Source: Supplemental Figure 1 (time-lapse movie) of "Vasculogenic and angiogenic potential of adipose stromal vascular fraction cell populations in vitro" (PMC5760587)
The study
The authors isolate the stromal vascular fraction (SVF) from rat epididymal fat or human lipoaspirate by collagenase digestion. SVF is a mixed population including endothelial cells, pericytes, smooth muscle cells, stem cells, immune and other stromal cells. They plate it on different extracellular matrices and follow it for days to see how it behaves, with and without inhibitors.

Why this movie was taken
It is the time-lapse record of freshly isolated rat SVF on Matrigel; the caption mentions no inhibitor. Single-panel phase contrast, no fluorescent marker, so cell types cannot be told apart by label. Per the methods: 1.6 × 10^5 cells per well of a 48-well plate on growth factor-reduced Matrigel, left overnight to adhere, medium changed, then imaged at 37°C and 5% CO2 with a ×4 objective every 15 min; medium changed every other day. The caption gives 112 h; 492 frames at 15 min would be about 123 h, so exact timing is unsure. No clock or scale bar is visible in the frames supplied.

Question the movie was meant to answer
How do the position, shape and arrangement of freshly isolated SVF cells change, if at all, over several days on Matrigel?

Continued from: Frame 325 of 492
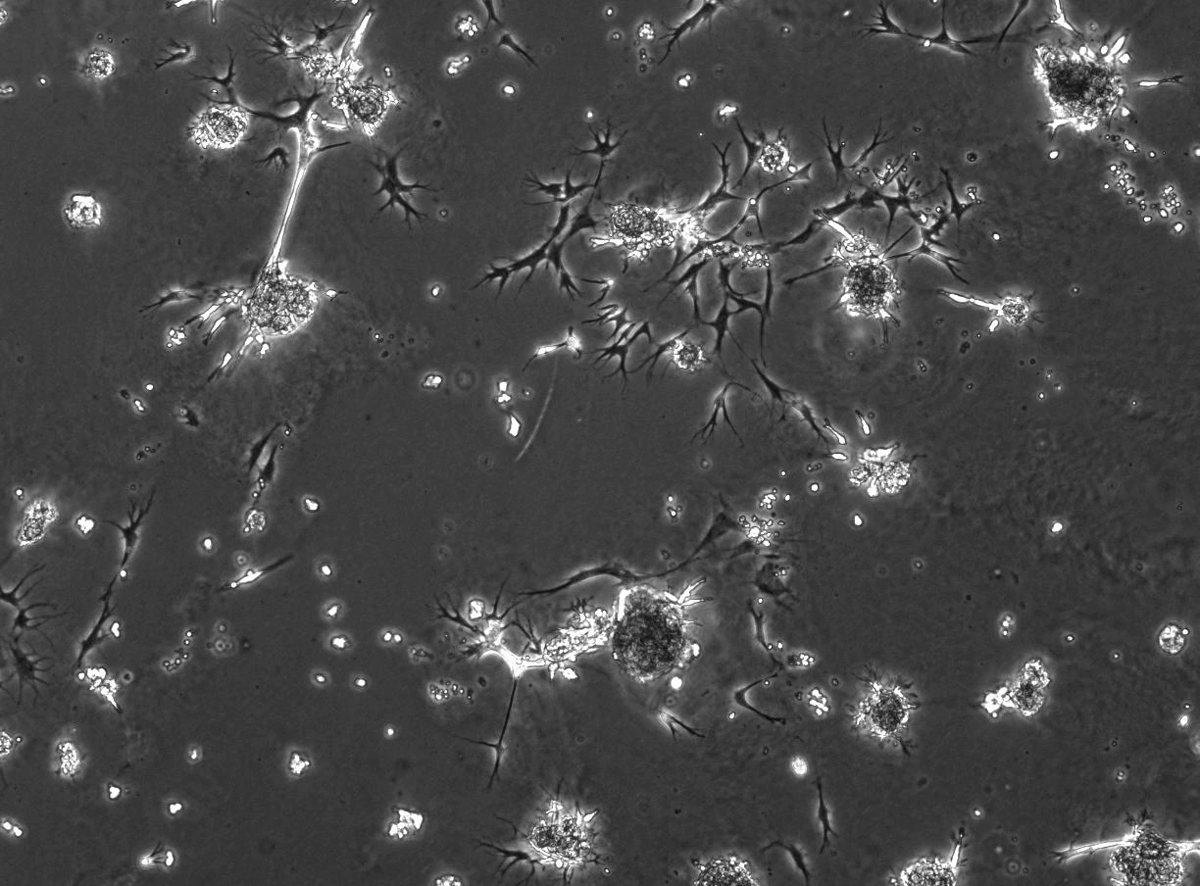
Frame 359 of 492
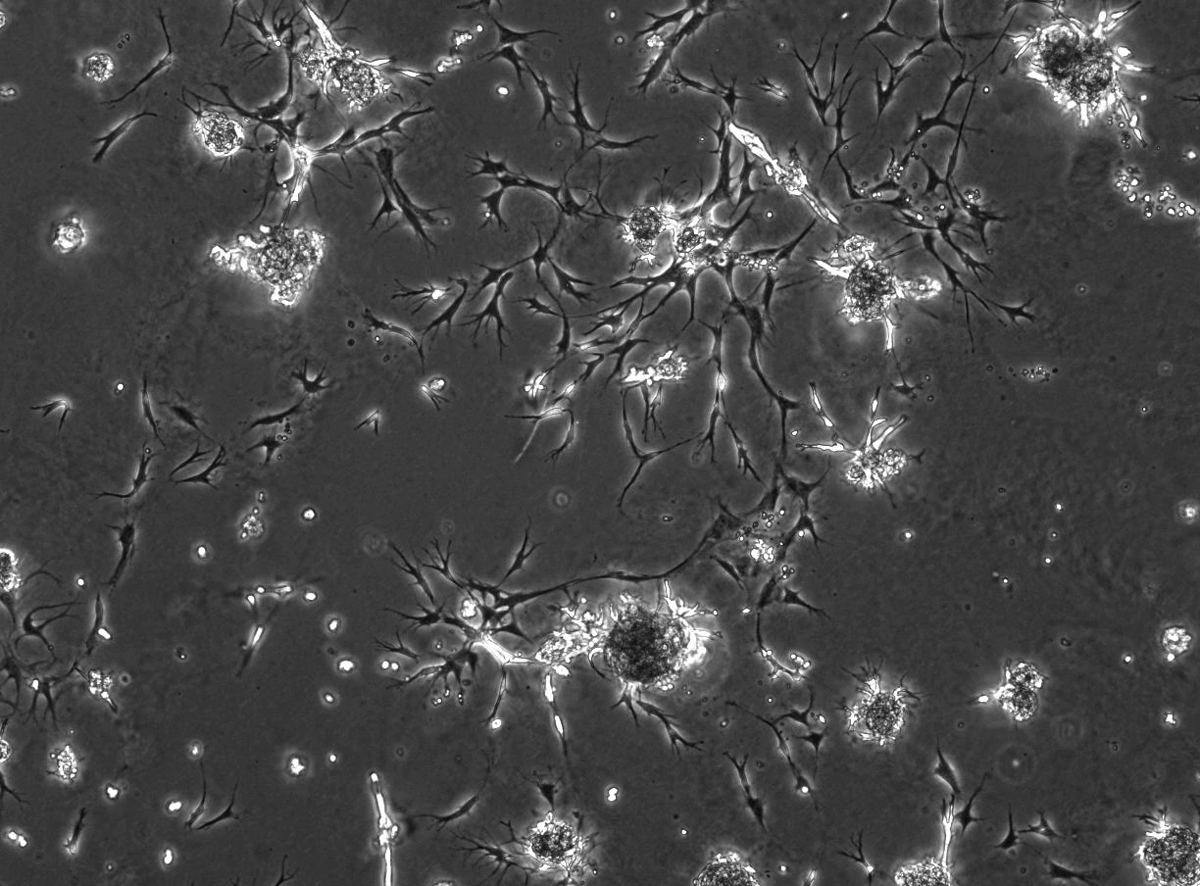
The stromal vascular cells shift further from aggregation to dispersal over a nominal 8.5 h, as the central clump shrinks to small round remnants while branched phase-dark cells radiate from it. Emigration probably supplies much of this mesh, but division adds to it: early on, a mesh cell below the central clump briefly swells, pinches into two lobes and flattens back into its chain. Around mid-interval, the leading cell of a lower chain leaves it and settles on the small group beside the hub; by the end the chain behind it appears to touch the star-shaped cells there, bringing two regional islands to the edge of continuity. The cells still change neighbours: one that leaves the left-hand mass meets the mesh, but that contact does not last.

Traction persists. The small right-hand clump, whose process I saw without clear contact, reaches the round cluster by mid-interval and is drawn into it. The left-hand mass climbs its shortening cord and loses its trailing processes, leaving spread cells behind. The round cluster's bright sprout reaches a small clump above it within about 3 h; that clump then stretches outward while the bridge thins at its base.

Spread cells now appear in sparse regions too, and the hub fans out more stars. Increasing matrix adhesion, or remodelling of the gel, could favour this migration. The shapes suggest stromal cells, but endothelial identity and lumens remain unresolved.

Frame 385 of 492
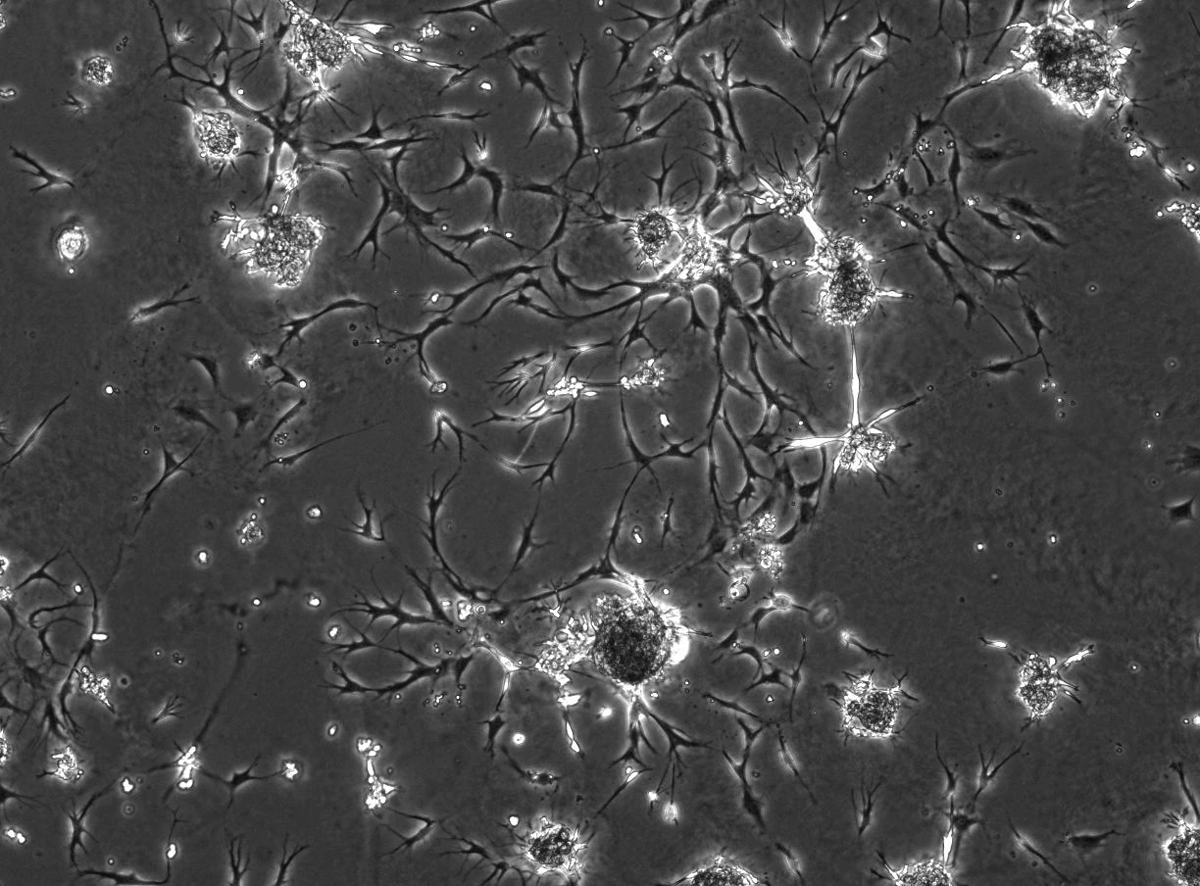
The stromal vascular cells now join regional islands into a larger, still shifting assembly over a nominal 6.5 h. A chain of branched, phase-dark cells from the central mesh advances downward and meets the hub's upward sprout about midway; the contact persists to the end. The hub's older arched link to the small group beside it thins and breaks about two hours later, so the assembly swaps routes rather than simply adding them. Division feeds it as well: two mesh cells beside the round cluster round up and split into two lobes within about half an hour.

The round cluster and the clump below extend processes toward each other and join within about two hours. Their cord stays straight and shortens only modestly, suggesting tension balanced by anchorage. The small clump bridged above the cluster pulls in its stretched outer end and becomes a spiky mass; its connection looks tenuous, then a bright strand joins them, so the outward extension did not mature into a stable branch.

At lower left, a bright cord rapidly contracts into a compact clump, while an elongated cell group travels downward, trailing a thin process. Mesh cells also line up into longer strands approaching the upper-left clumps, possibly guided by matrix tension. Lumens and cell identities remain unresolved.

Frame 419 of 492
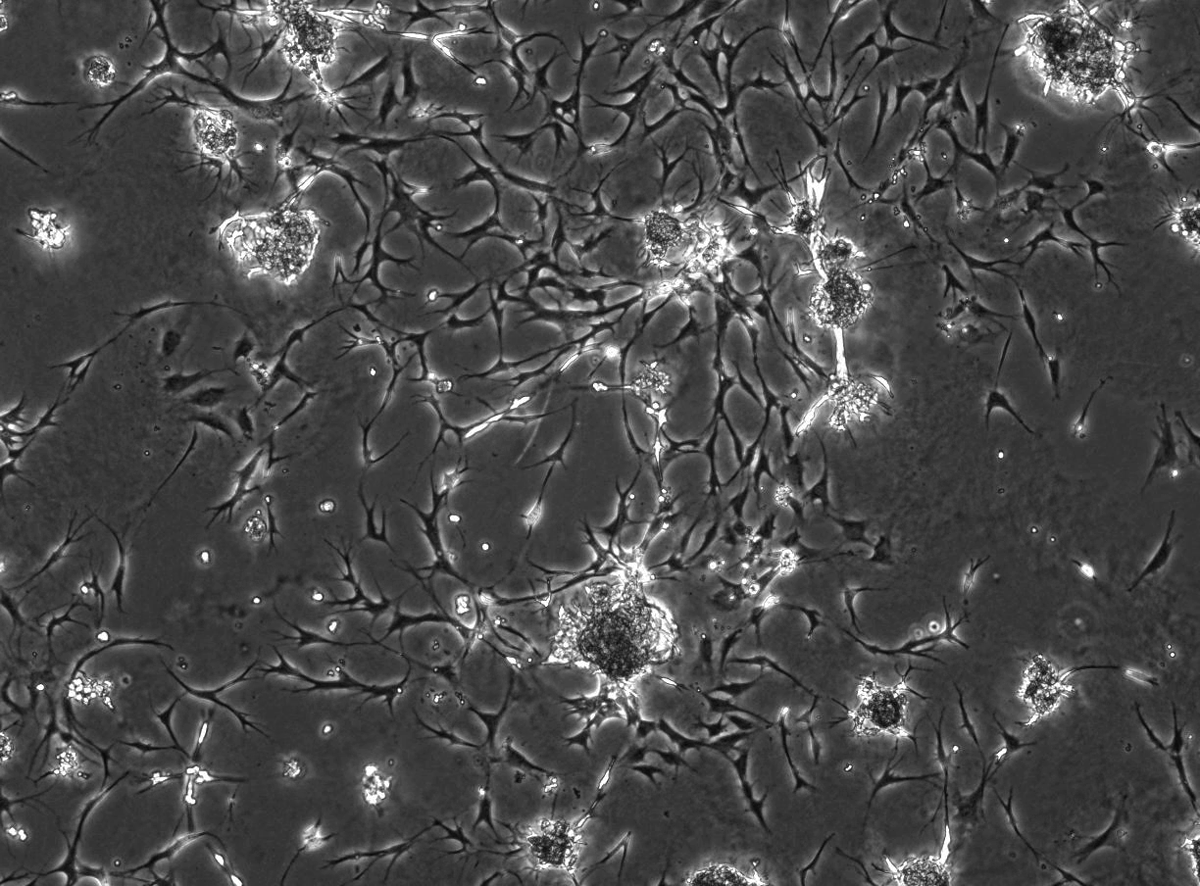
The stromal vascular cells fill gaps between islands over a nominal 8.5 h, making the upper field an almost continuous mesh. Branched, phase-dark cells outline open loops and surround the upper-left clumps. Both migration and proliferation drive this: at least ten spread cells round up for one to three frames, 15–45 min, and flatten again as two daughters, mostly in the upper mesh and around its open edges. Adherent cells generally loosen their matrix grip and round up to divide (PMC10104879), so the mesh must let go and re-form locally as it grows.

At the hub, the first chain appears to loosen mid-interval, but parallel chains to its right take over and a strand refills the gap late on. Multiple routes thus keep the islands linked while individual contacts turn over. The small group beside the hub breaks into fragments as flat cells appear around it, probably emigrating from it.

Multilayered clumps still contract. The spiky mass is pulled against the round cluster within a few hours, then the lower clump is drawn up as its cord shortens and thickens. The balance I inferred between tension and anchorage was therefore temporary. The hub also absorbs its side lobe. The loops resemble a vascular network, but lumens and endothelial identity remain unproven.

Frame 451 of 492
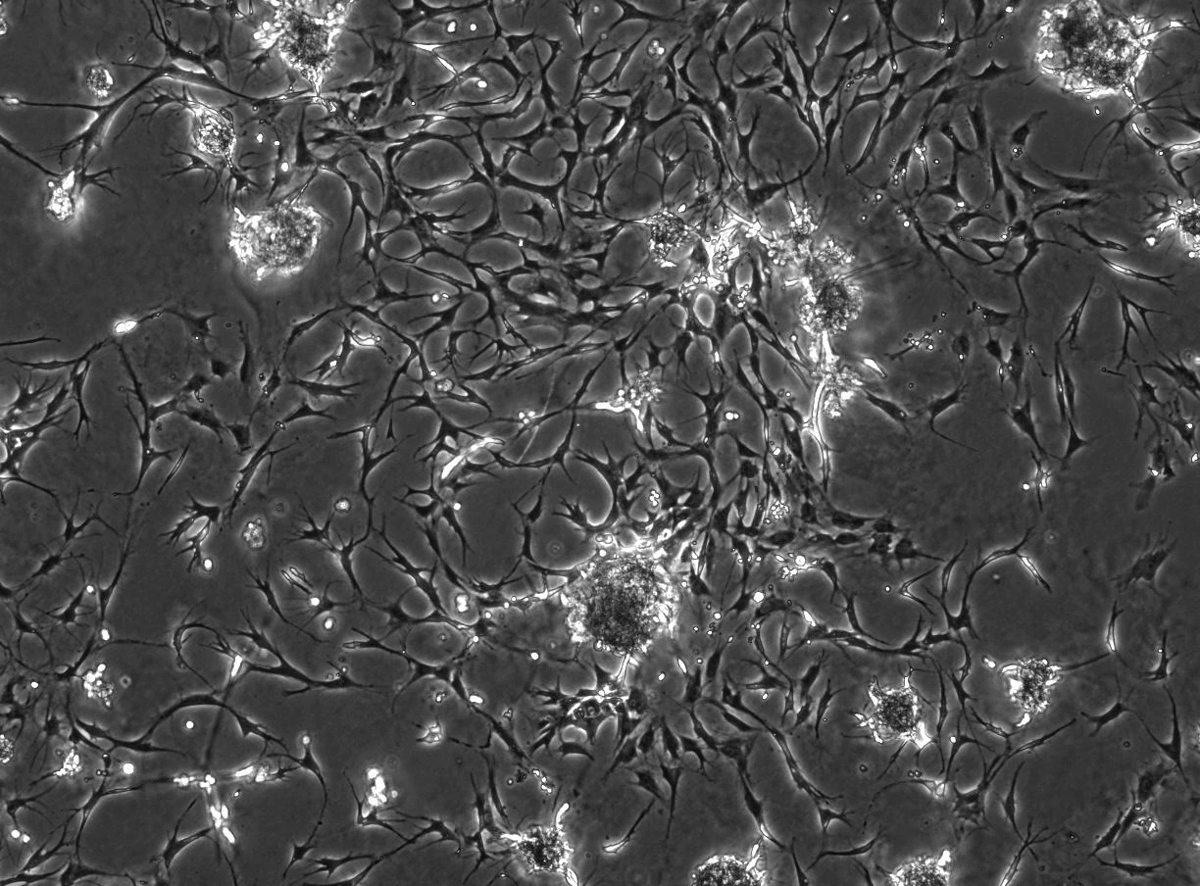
The stromal vascular cells consolidate their mesh over a nominal 8 h, packing existing territory as well as crossing gaps. Branched cells thicken the chains right of the hub into a column of parallel cells, and star-shaped cells enter the large opening above the hub. Many loops now have smooth, rounded edges, as expected when connected cells pull between adhesion points. The mesh gains cells while the hub stays similar in size, and division is a visible source: at least seven spread cells, scattered from the upper mesh to the lower field, round up and flatten again as two. The ground covered by phase-dark cells grows by roughly a quarter.

Traction continues. The clump below the round cluster is drawn up and loosens into a strand, while bright cells build an arch between the round cluster and the central clump's remnants. Another bright cord reaches the small group above the hub by mid-interval, but its bright cells then draw back to either side, leaving only thin dark cell processes across the middle.

At upper left, spread cells reach the isolated clump late on, and it shifts toward them. Identities and lumens remain unresolved.

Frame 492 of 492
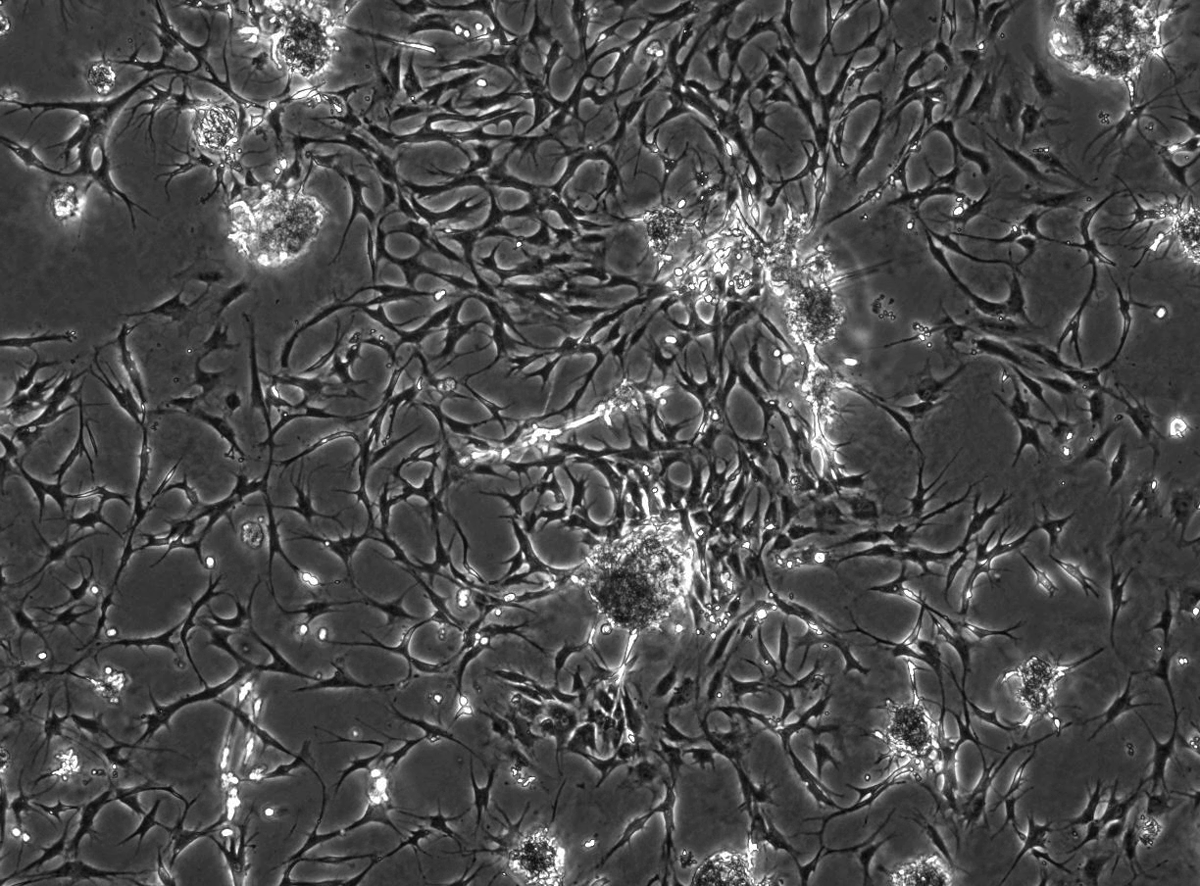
The stromal vascular cells end the movie still remodelling: over a nominal 10 h, flat cells pack the mesh more densely while multilayered masses keep pulling on it. Division continues to supply them, with at least eight more spread cells rounding up and splitting in two. The small group above the hub extends bright cells leftward, rejoining the cord from which its bright cells had drawn back, within a few hours. The strand then shortens and thickens, so that link was only interrupted. This again suggests cells crawling along a contact, then actomyosin traction.

The hub is drawn up toward the mesh, stretching its lower attachment into a thin tether, as expected if the denser chains above pull harder. At upper left, the isolated clump loses its spread-cell contacts, so that link was transient.

Across the movie, rounded aggregates compacted, bridged and merged, then released spread migratory cells that multiplied and formed a broad, looped assembly. Dense clumps and open gel persist. The mesh resembles a vascular network, but phase contrast cannot establish endothelial identity, lumens or perfusable vessels.

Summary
The stromal vascular fraction behaves as a contest between cohesion and spreading: cells pull on neighbours and gel, and their arrangement depends on which adhesions hold. Times are nominal, at 15 min per frame. At first, cells were rounded singles and irregular clumps. Over about 17 h the clumps compacted, probably through cadherin contacts and actomyosin tension. From about 21 to 50 h, clumps sent out processes, bridged and hauled each other in, although some cords broke. Around 50.5–51.5 h, loose cells vanished and protrusions withdrew across the field; contraction then dominated until about 58 h. From about 58–69 h, flat, branched cells emerged from the central clump and spread into a mesh. Regional islands joined by about 96 h, and by about 123 h a looped cell assembly covered much of the field, with dense masses still pulling on it. The mesh grew by emigration and by division: spread cells rounded up and re-spread as two, the first clear case at about 82 h and many from about 98 h. Lumens and cell identities remain unknown.

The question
Yes: position, shape and arrangement all changed greatly. Rounded, scattered cells and clumps (frame 1) became spiky, bridged clusters (frame 143), then fewer, denser masses (frame 234). Flat, branched cells next spread from them (frames 278–325) and later divided, producing a broad looped mesh with remaining clumps and open gel (frame 492). Cells crawled, and whole clumps were drawn together. The movie answers the descriptive question clearly for this field, but only partly explains it. It cannot separate vasculogenesis, angiogenic sprouting and stromal outgrowth, or show that the mesh is vascular. It has no inhibitor or matrix comparison, and exact timing is unsure.

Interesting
1. Field-wide protrusion withdrawal. Unconnected clumps retracted together (frames 203–207), then partly recovered. This could reflect cooling or a contractile cue in fresh medium. The synchrony is convincing, with processes shrinking around all nine clumps checked; the cause is a guess. Test with mock handling, prewarmed or conditioned medium, and ROCK inhibition.

2. Clumps have different fates. The central clump shrank as spread cells radiated from it, while the hub stayed dense with a dark core. Clumps may differ in cell composition, or in matrix adhesion relative to cohesion. The divergence is clear; the reason is not. Test with live endothelial and pericyte labels, a viability dye, and later sectioning.

3. Long bridges become tracks and towing lines. Thin processes crossed open gel, cell bodies filled them, and masses then moved together. Gel tension may guide outgrowth, and actomyosin may power towing. The sequence recurred, but the mechanism is only probable. Test with embedded beads, collagen imaging, laser cutting of bridges and blebbistatin.

